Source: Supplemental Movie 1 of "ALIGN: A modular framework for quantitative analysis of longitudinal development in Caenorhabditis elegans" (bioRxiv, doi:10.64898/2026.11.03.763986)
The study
The authors build a software pipeline for long time-lapse recordings of single C. elegans. It segments each animal, computationally straightens it, checks image quality, and extracts features such as body size and moult timing.

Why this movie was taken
It is an example of automated whole-body segmentation of arrayed animals. Wild-type worms expressing a bright red fluorophore in somatic tissue (eft-3p::mScarlet) were imaged every 10 min over two days, through larval development. In the study's method, embryos are placed in agarose microchambers with bacteria as food, then sealed in and filmed. The movie shows no raw fluorescence: white is what a deep-learning model labelled as animal, black is background. The layout is a 10 × 10 montage, one individual per tile, separated by thin white grid lines. Masks are not straightened, so position and posture are as imaged. There are 250 frames; no clock or scale bar is printed, and chamber size and microscope are not stated for this movie.

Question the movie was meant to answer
What does the segmentation give for each individual over time, in mask shape, size and posture, and how consistent is it between frames and between animals?

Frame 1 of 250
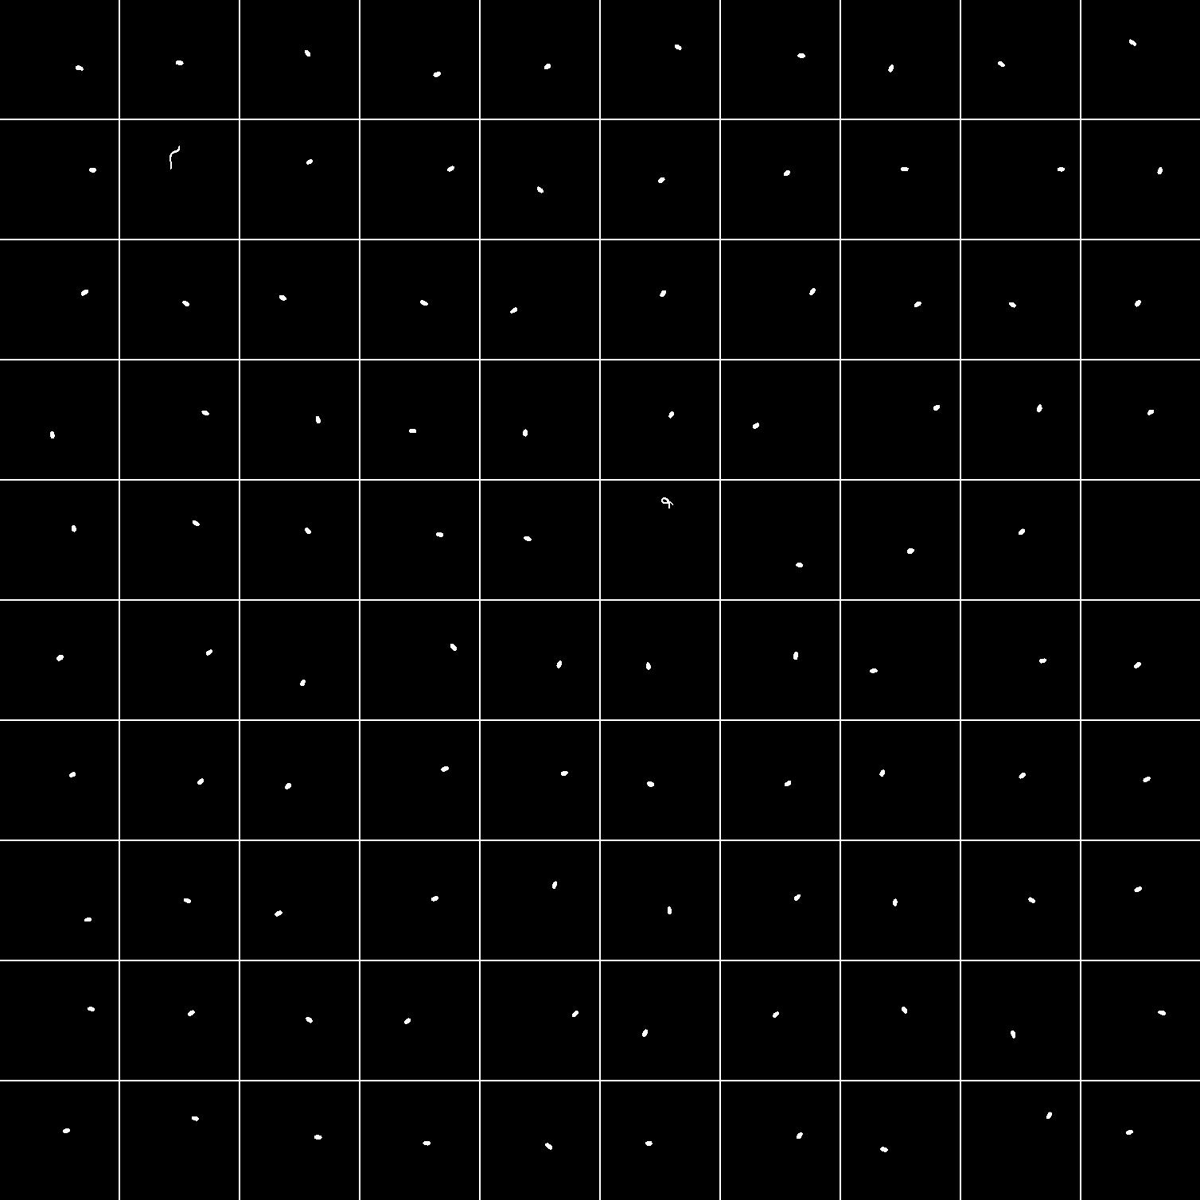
Each chamber holds one *C. elegans* with bacteria as food, and nearly all the animals are still embryos inside the eggshell: their masks are compact ovals, each at its own angle and place in the chamber. From other work, a late embryo has elongated to several times the length of its shell and lies folded within it, so the oval records the packed animal and says little about its true body length. Two animals have already hatched as larvae. One, in the second row, is stretched into a thin, bent line, while the other, in the fifth row, is curled so that its body crosses itself. One fifth-row chamber has no mask, which could mean a missed detection, a weak signal or no animal.

After hatching, a larva normally feeds by pharyngeal pumping, crawls by alternating contraction of dorsal and ventral body-wall muscle, and grows through four larval stages separated by moults, when it stops feeding and sheds its cuticle. Because eft-3p drives mScarlet broadly in somatic tissue, the mask should follow the body outline through this growth. The recording will test whether it does so across hatching, posture changes and enlargement. These first masks already suggest that hatching is not synchronous.

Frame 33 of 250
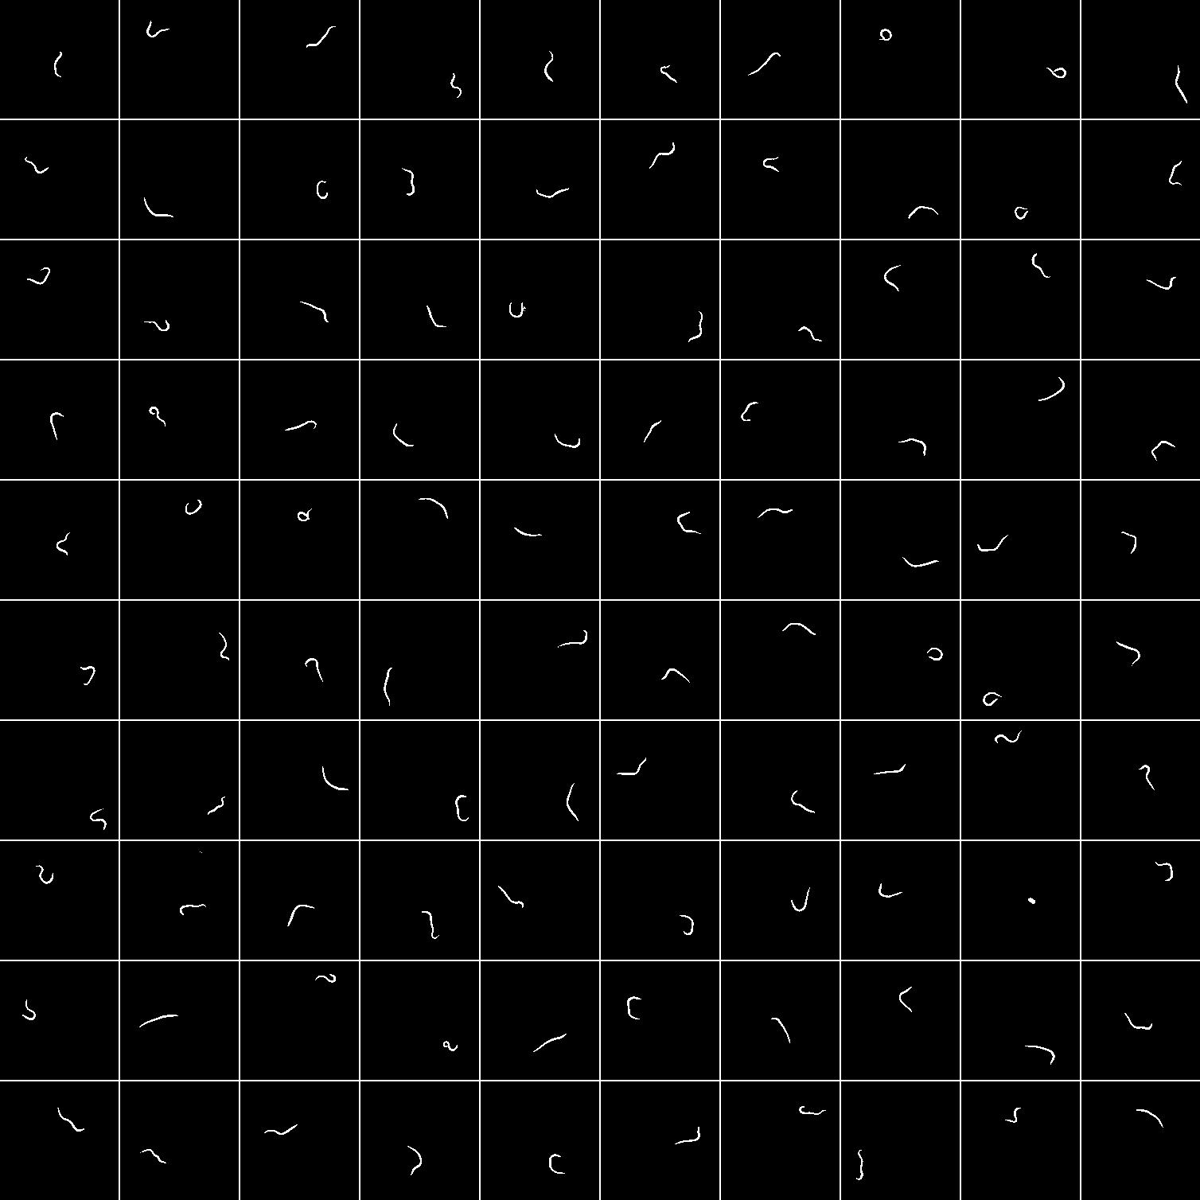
Hatching has swept through almost the whole population over about five hours. About half the animals are out by 1.7 h and two-thirds by 2 h, and only four remain as compact ovals by about 4.5 h. One, in the eighth row, is still an oval where it began, so it may be late or arrested. The spread probably reflects embryos loaded at different ages. In other work, hatching combines enzymatic weakening of the eggshell with the embryo's own muscle movements.

Freed from the shell, each larva unfolds into a thin body several times the oval's length, which is release of length already built rather than sudden growth. The larvae change place and posture between frames, as expected from active body-wall muscle. Masks keep the central gap when a body curls into a ring, though self-contact obscures its ends.

The empty fifth-row chamber did contain an embryo: its mask appeared later and it hatched among the last, consistent with a younger embryo whose eft-3p::mScarlet was initially too dim.

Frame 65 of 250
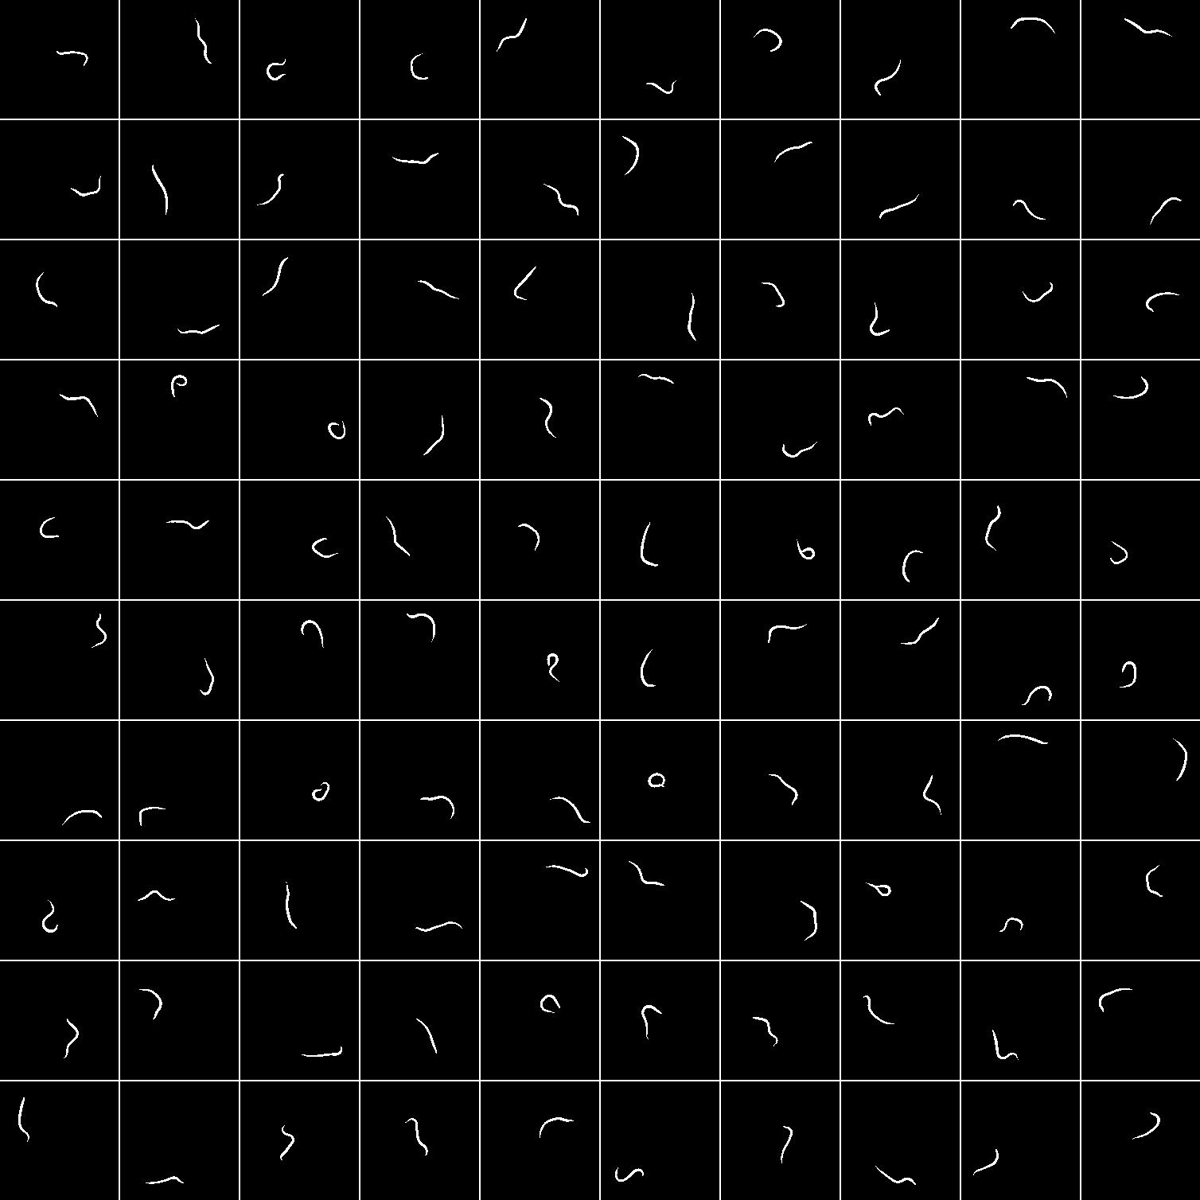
The whole population is now in larval life, and the main process is slow growth. The last oval, in the eighth row, gave way to a thin larva between about 6 and 7 h, so that embryo was late rather than arrested. Its mask is still among the smallest, as expected from less time feeding.

Relaxed larvae elsewhere look roughly a quarter longer than at 5 h and slightly thicker. Unlike the abrupt unfolding at hatching, this gradual gain suggests new tissue, probably built from bacterial food: L1 growth comes largely from enlargement of existing cells, and the cuticle can stretch between moults. Posture makes exact lengths unreliable without straightening.

The larvae keep changing place and switching among straight, bent and looped postures, so neuromuscular activity continues. I see no clear moult: outlines do not show shed cuticle, and these widely spaced views could miss a quiescent bout. All 100 chambers now yield a mask.

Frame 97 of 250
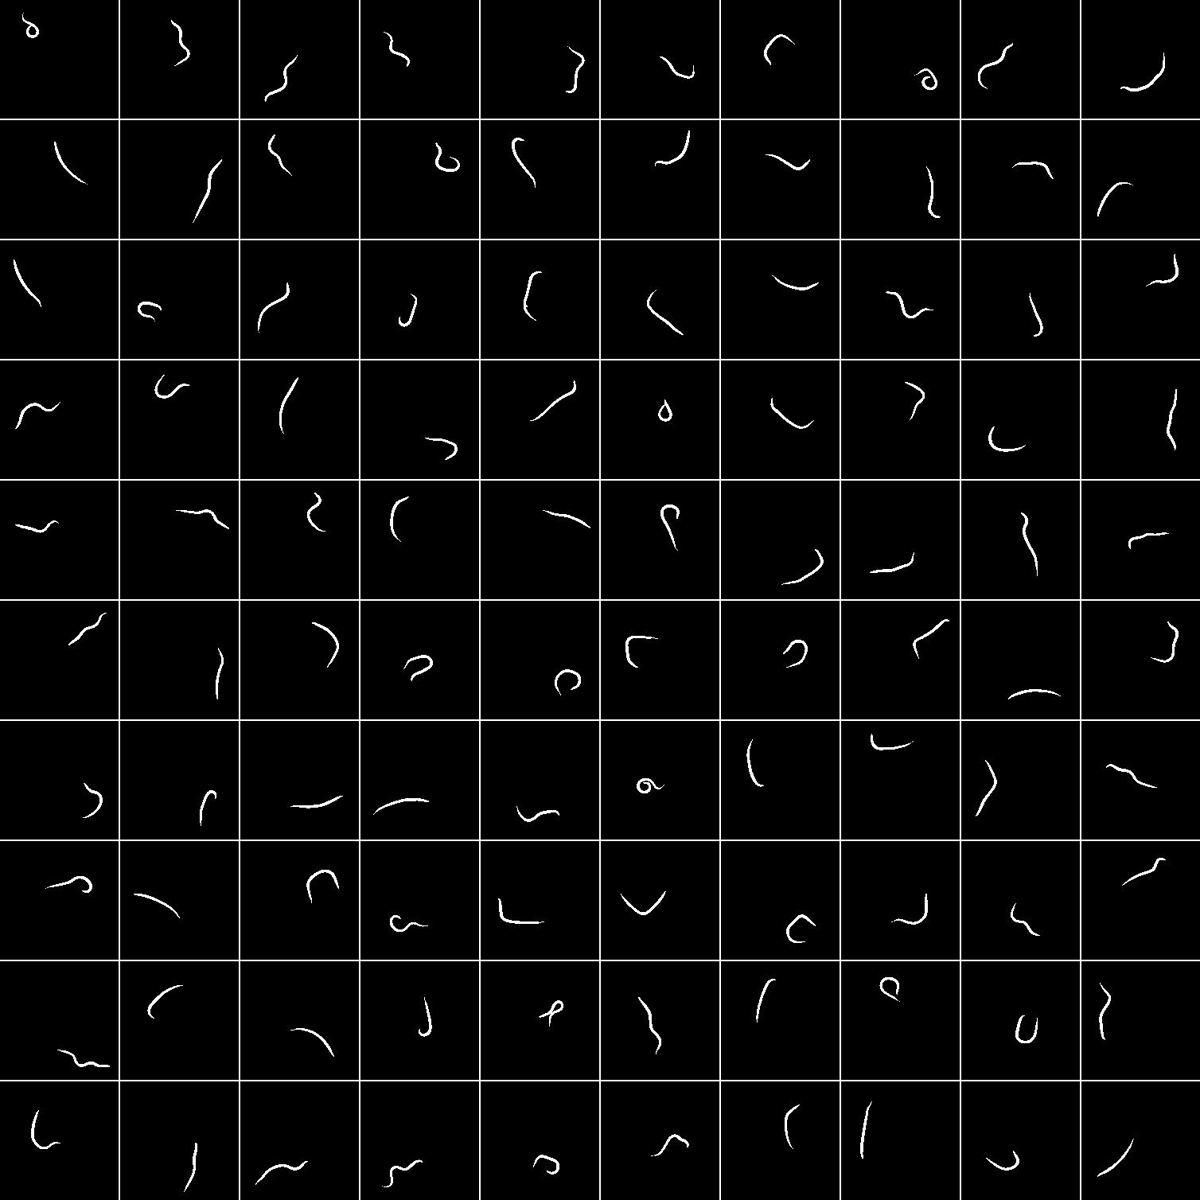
Most larvae pass through what is probably the first moult between about 10.7 and 16 h. Their growth is stepwise: body area rises by about 8% an hour while a larva feeds, nearly stops for about an hour around 12 h after hatching, then climbs again faster than before. In similar microchambers, growth halts like this while a moulting larva stops feeding, and its restart marks the next stage (PMC9170734). Staggered hatching spreads the pauses between about 12 and 16 h, so the population as a whole still seems to grow steadily, gaining about a fifth in length.

Roughly a quarter of the larvae enlarge more slowly, and few of these have paused by 16 h. They did not hatch later than the rest, so their growth itself differs.

The pause brings little lasting stillness: nearly every animal has changed place between views 10 min apart. Body-wall muscle still bends larvae tightly enough to coil or cross themselves, in the first, seventh and ninth rows. Every chamber retains a mask, but self-contact makes those outlines less certain.

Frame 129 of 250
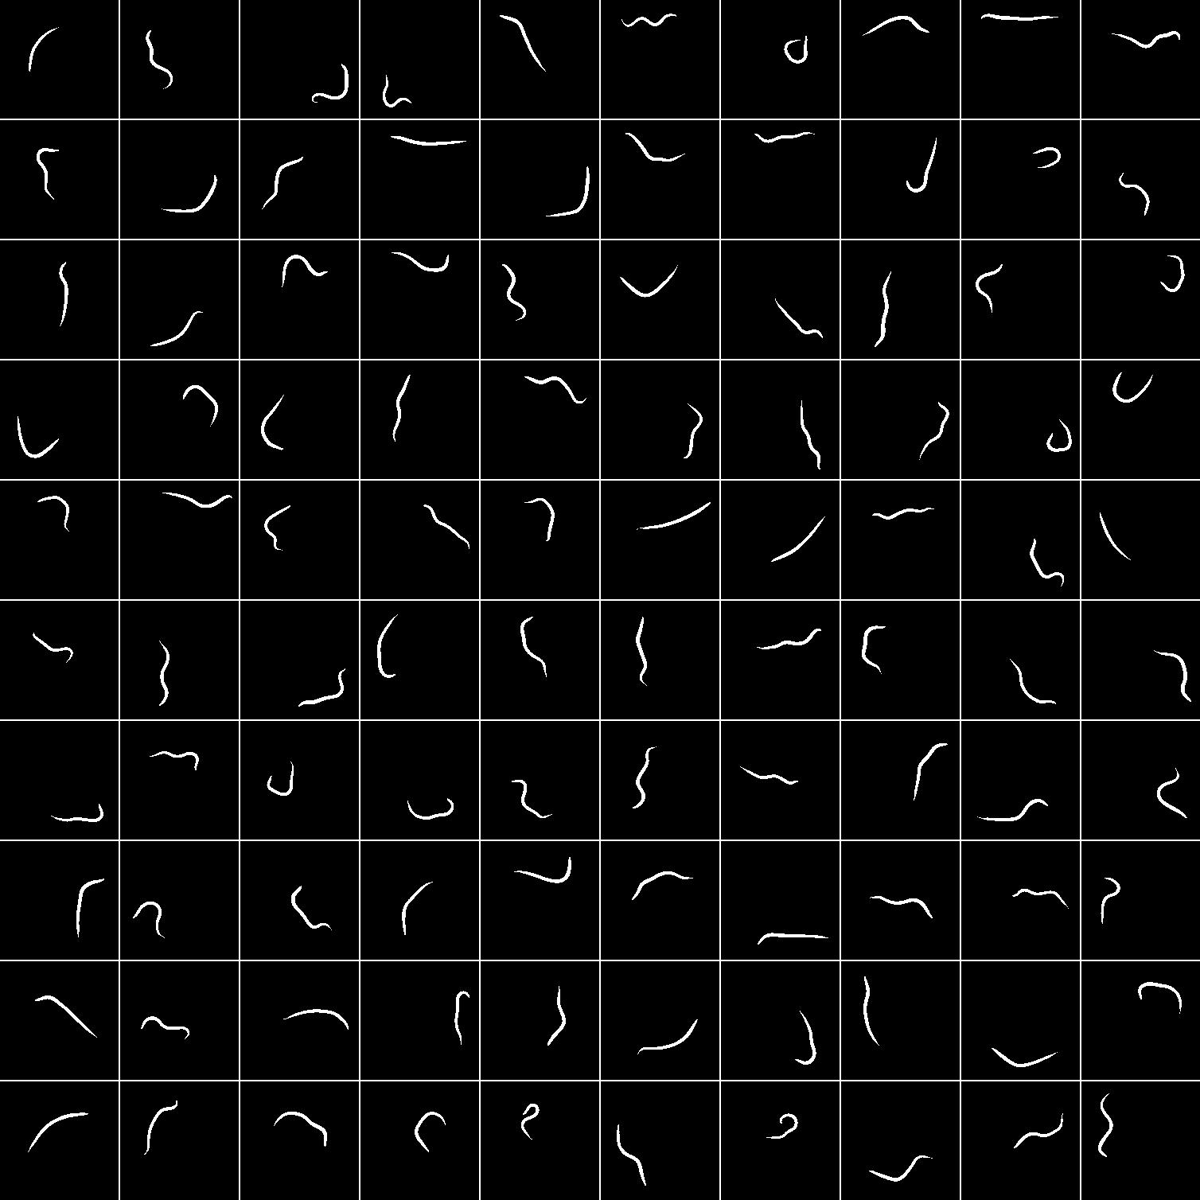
Most larvae grow through what is probably L2 between 16 and 21.3 h: released from the first pause, their body area rises by about half, with extended bodies roughly a fifth longer and slightly thicker, as in the first and ninth rows. Towards the end, the earliest hatchers slow again at about 20 h after hatching, which probably marks the approach of the second moult.

A slower quarter of the population gains only about 30% and passes its own first pause in this interval, typically about 15.5 h after hatching, some 3 h late for age. The smallest second- and fifth-row animals mostly belong to it. Few of them hatched late, so slow growth explains their size better than a late start. Poorer feeding or an intrinsic delay could be the cause.

Body-wall muscle still drives full changes of place and posture. Closed rings are fewer than at 16 h, while shallow waves and long arcs are common. This may be chance, since coils came and went in between. Several larvae lie straight along a tile's edge, probably following the chamber wall. All 100 animals have a mask here.

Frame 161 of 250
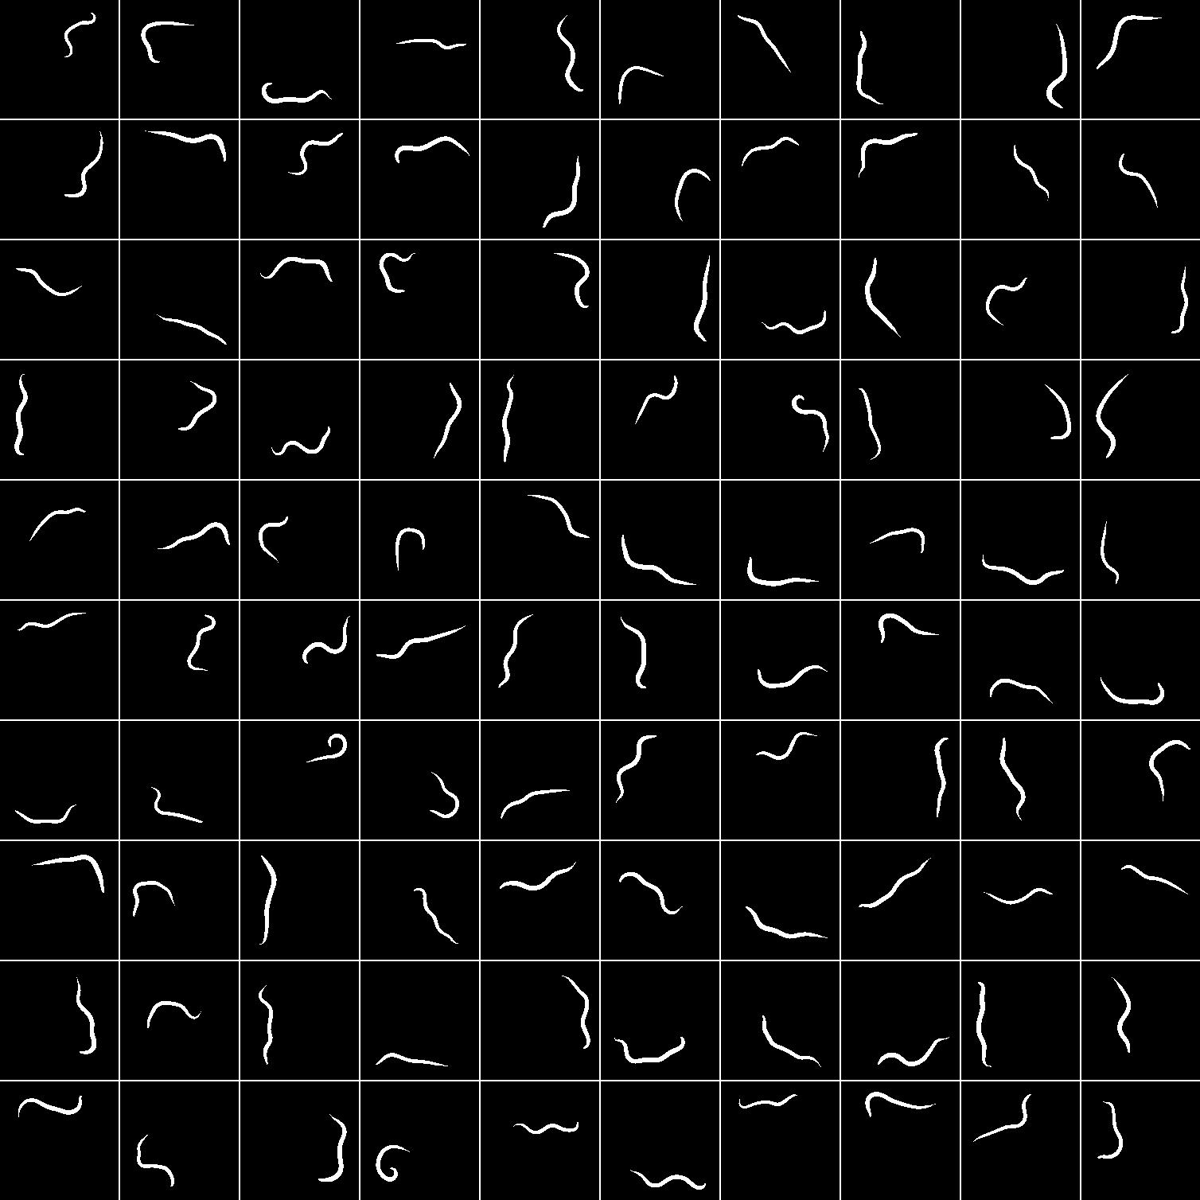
Most larvae pass through a second growth pause between 21.3 and 26.7 h, probably the L2–L3 moult, and then gain girth visibly as well as length. The pause comes about 20–21.5 h after hatching. Growth then restarts faster than before it, and the larvae shift only about half as far between views while it lasts, as expected if lethargus is suppressing locomotion. Over the whole interval bodies become roughly a fifth longer and a fifth thicker, so volume probably rises about 1.7-fold. Continued feeding would supply this, with intestine, epidermis and muscle probably enlarging together.

The slower quarter has no second pause yet and gains only about a third in area, so the size gap widens. One of its members in the fifth row also hatched late, but most did not. Growth rate and stage timing therefore separate these animals more than hatching did.

Body-wall muscle still produces waves, hooks and spirals. Rings reappeared partway through, so their earlier scarcity was probably chance. Each animal still has a mask.

